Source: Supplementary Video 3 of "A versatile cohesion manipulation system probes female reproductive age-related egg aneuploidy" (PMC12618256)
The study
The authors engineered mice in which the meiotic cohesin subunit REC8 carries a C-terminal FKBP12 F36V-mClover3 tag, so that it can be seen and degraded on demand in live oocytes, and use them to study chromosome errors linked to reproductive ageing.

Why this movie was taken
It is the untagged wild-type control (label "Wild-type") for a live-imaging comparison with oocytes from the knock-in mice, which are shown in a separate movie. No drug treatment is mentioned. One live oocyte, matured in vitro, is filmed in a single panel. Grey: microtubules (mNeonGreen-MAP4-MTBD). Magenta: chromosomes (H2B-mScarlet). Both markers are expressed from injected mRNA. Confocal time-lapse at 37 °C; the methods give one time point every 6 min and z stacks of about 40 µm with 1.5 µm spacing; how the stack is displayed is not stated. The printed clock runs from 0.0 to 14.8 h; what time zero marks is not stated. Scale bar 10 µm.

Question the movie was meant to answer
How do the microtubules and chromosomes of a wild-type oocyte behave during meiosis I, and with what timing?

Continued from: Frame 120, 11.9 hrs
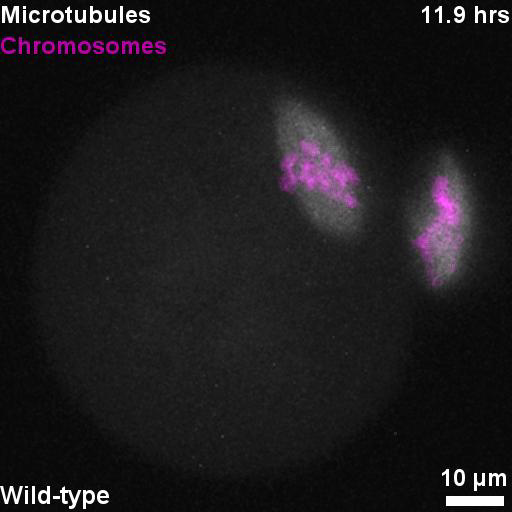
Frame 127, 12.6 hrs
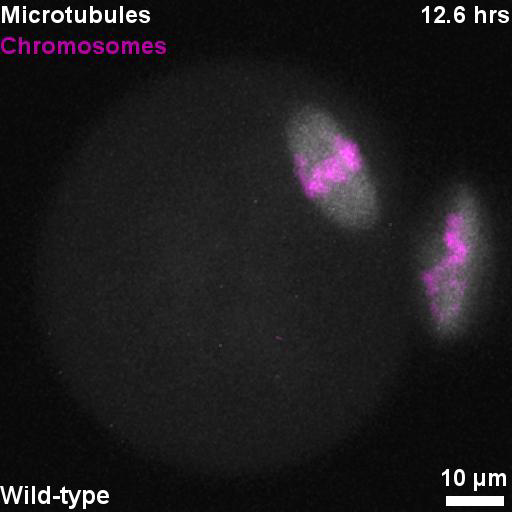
The oocyte is bringing its chromosomes into a metaphase II plate, and this congression takes about half an hour. At 12.0 to 12.1 h they still form a loose cluster across the middle of the spindle. They then pull together, and by 12.5 h H2B marks a compact band at the equator that persists at 12.6 h, with a short arm trailing toward one pole. Sister kinetochores are probably becoming bioriented, with centromeric REC8 resisting their pull. Because the band lasts while the spindle swings out and back, a viewing effect is a less likely explanation for the regrouping I noted.

The spindle shortens from about 28 to 24 µm and its ends become blunter, approaching the barrel typical of mouse metaphase II, although tilt may contribute.

The polar body's array instead lengthens to about 27 µm, but its chromosomes keep the same bent layout without forming a plate. It may lack working poles or enough congression factors. It also shifts some 7 to 8 µm around the oocyte.

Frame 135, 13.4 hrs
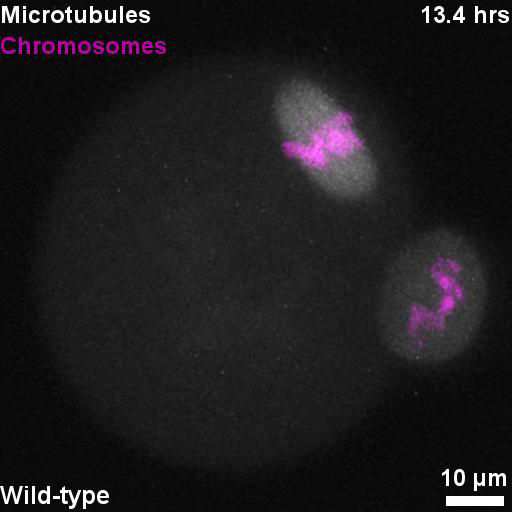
The oocyte holds a metaphase II spindle while its polar body abruptly loses its microtubule array. The oocyte's spindle stays near 24 to 25 µm long, and its chromosomes keep an uneven equatorial band whose outline shifts from frame to frame as attachments adjust and the spindle tilts. Sister chromatids do not separate, so centromeric REC8 is probably intact. Metaphase II arrest, which EMI2 maintains by restraining APC/C, would fit.

The polar body's array first lengthens steadily from about 27 to 38 µm, with tapering ends, probably stretching the small cell. Then, between 13.3 and 13.4 h, MAP4-MTBD becomes diffuse throughout a body about 19 by 24 µm, so the microtubules have largely depolymerised. The chromosomes remain condensed and bent, which argues against a completed return to interphase. Loss of ATP, rising calcium or early degeneration could be responsible. The polar body retains reporter, so gross membrane rupture is unlikely.

Collapse in one compartment alone supports functional isolation, though abscission remains unproven.

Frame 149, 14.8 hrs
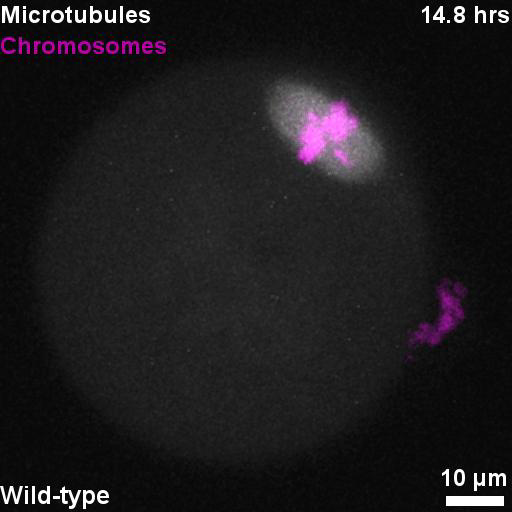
The first polar body swells and ruptures, while the oocyte keeps its metaphase II spindle to the end of the movie. From 13.4 to 13.7 h the polar body, with MAP4-MTBD still filling it diffusely, rounds up and its outline grows by about 14%. At 13.8 h the MAP4-MTBD has gone within a single six-minute step, leaving condensed H2B-labelled chromosomes, dimmer but in the same bent shape. Their persistence argues against a focus shift: soluble reporter probably leaked through a broken membrane while histone stayed on DNA. Swelling first suggests the membrane was losing control of water and ions, so the collapse at 13.4 h looks like early degeneration, known for mouse polar bodies. The oocyte's cytoplasm is unaffected, so abscission was probably complete, or the neck firmly plugged.

The oocyte's spindle stays about 25 µm long but swings some 10 to 15°, lying more parallel to the cortex. Its chromosomes spread into a broad cluster at 13.6 to 13.9 h, partly through tilt, then regroup. One small H2B body sits off the band at 14.8 h, perhaps a chromosome still adjusting its attachment. No anaphase II occurs, fitting EMI2-maintained arrest with centromeric cohesion intact.

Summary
A mouse oocyte must part its homologues once, keep sister chromatids together and discard half its chromosomes in a small cell. It does this with an acentriolar spindle that pulls against cohesin; neither REC8 nor separase is visible here, so their roles come from other work. The nucleus excluded MAP4-MTBD until 0.9 h and no longer did at 1.0 h, so the envelope probably broke down then, and chromatin was compact by 1.2 h. Bivalents spread over a microtubule ball by 2.8 to 3.2 h, then settled into a stable order by about 7 to 8 h. The spindle was clearly bipolar when seen side-on at 9.0 h. Homologues still formed one plate at 10.1 h, were separating at 10.2 h and lay in two sets at 10.3 h. The sets first moved to the poles; the spindle itself lengthened mainly after 10.7 h. The cleavage ring narrowed the spindle to a thread by 11.4 h. A second spindle formed at 11.6 to 11.7 h, its chromosomes gathered at the equator by 12.5 h, and it persisted without anaphase II to 14.8 h, while the polar body swelled and ruptured between 13.7 and 13.8 h.

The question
The movie answers it clearly for the order of events and for late timing, and partly for early steps. Frames at 10.1 to 10.3 h bracket anaphase I, about nine hours after envelope breakdown, at the late end of published mouse timing (PMC6168559). Frames at 10.5 to 11.4 h show polar body extrusion, and those from 11.6 to 14.8 h show the meiosis II spindle. Breakdown is read from loss of a faint exclusion zone, without a nuclear marker. The end-on view at 6.0 h hides when bipolarity and alignment arose, and movement along the viewing axis hides part of the path to the cortex. One transient laggard joined its set by 10.5 h, but correct segregation was not proven by counting. In the knock-in movie (Supplementary Video 4), exclusion is lost at 1.3 h and anaphase starts at about 10.8 h, an interval of 9.5 h against 9.2 h here. The two oocytes therefore keep similar time, but one of each gives no range.

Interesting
The polar body built a spindle-like array at 11.6 h that grew to about 38 µm without a plate, then collapsed by 13.4 h before the cell swelled and ruptured. In the knock-in movie the polar body also draws out a long array, but keeps it to the end, so collapse is not inevitable. That the array shares the oocyte's cell-cycle state but lacks working poles is a guess. A CDK1 sensor, pericentrin, calcium and membrane-integrity dyes would test this, with gentler illumination as a control for light damage.

The second spindle appeared across the old anaphase axis within minutes of the neck closing. Chromatin-driven nucleation or recycled midzone tubulin could supply it; I am confident of the timing, not the source. Photoactivated tubulin and Ran inhibition would separate these.

The first spindle turned from end-on to side-on and back between 8.2 and 9.4 h, moving at up to about 0.7 µm per minute, while its bivalents kept an ordered layout. The cytoplasm's faint microtubule texture did not travel with it, so active movement within the cell is likelier than whole-oocyte rolling, though that texture is weak. Surface beads as landmarks and three-dimensional tracking, with and without actin inhibitors, would decide.

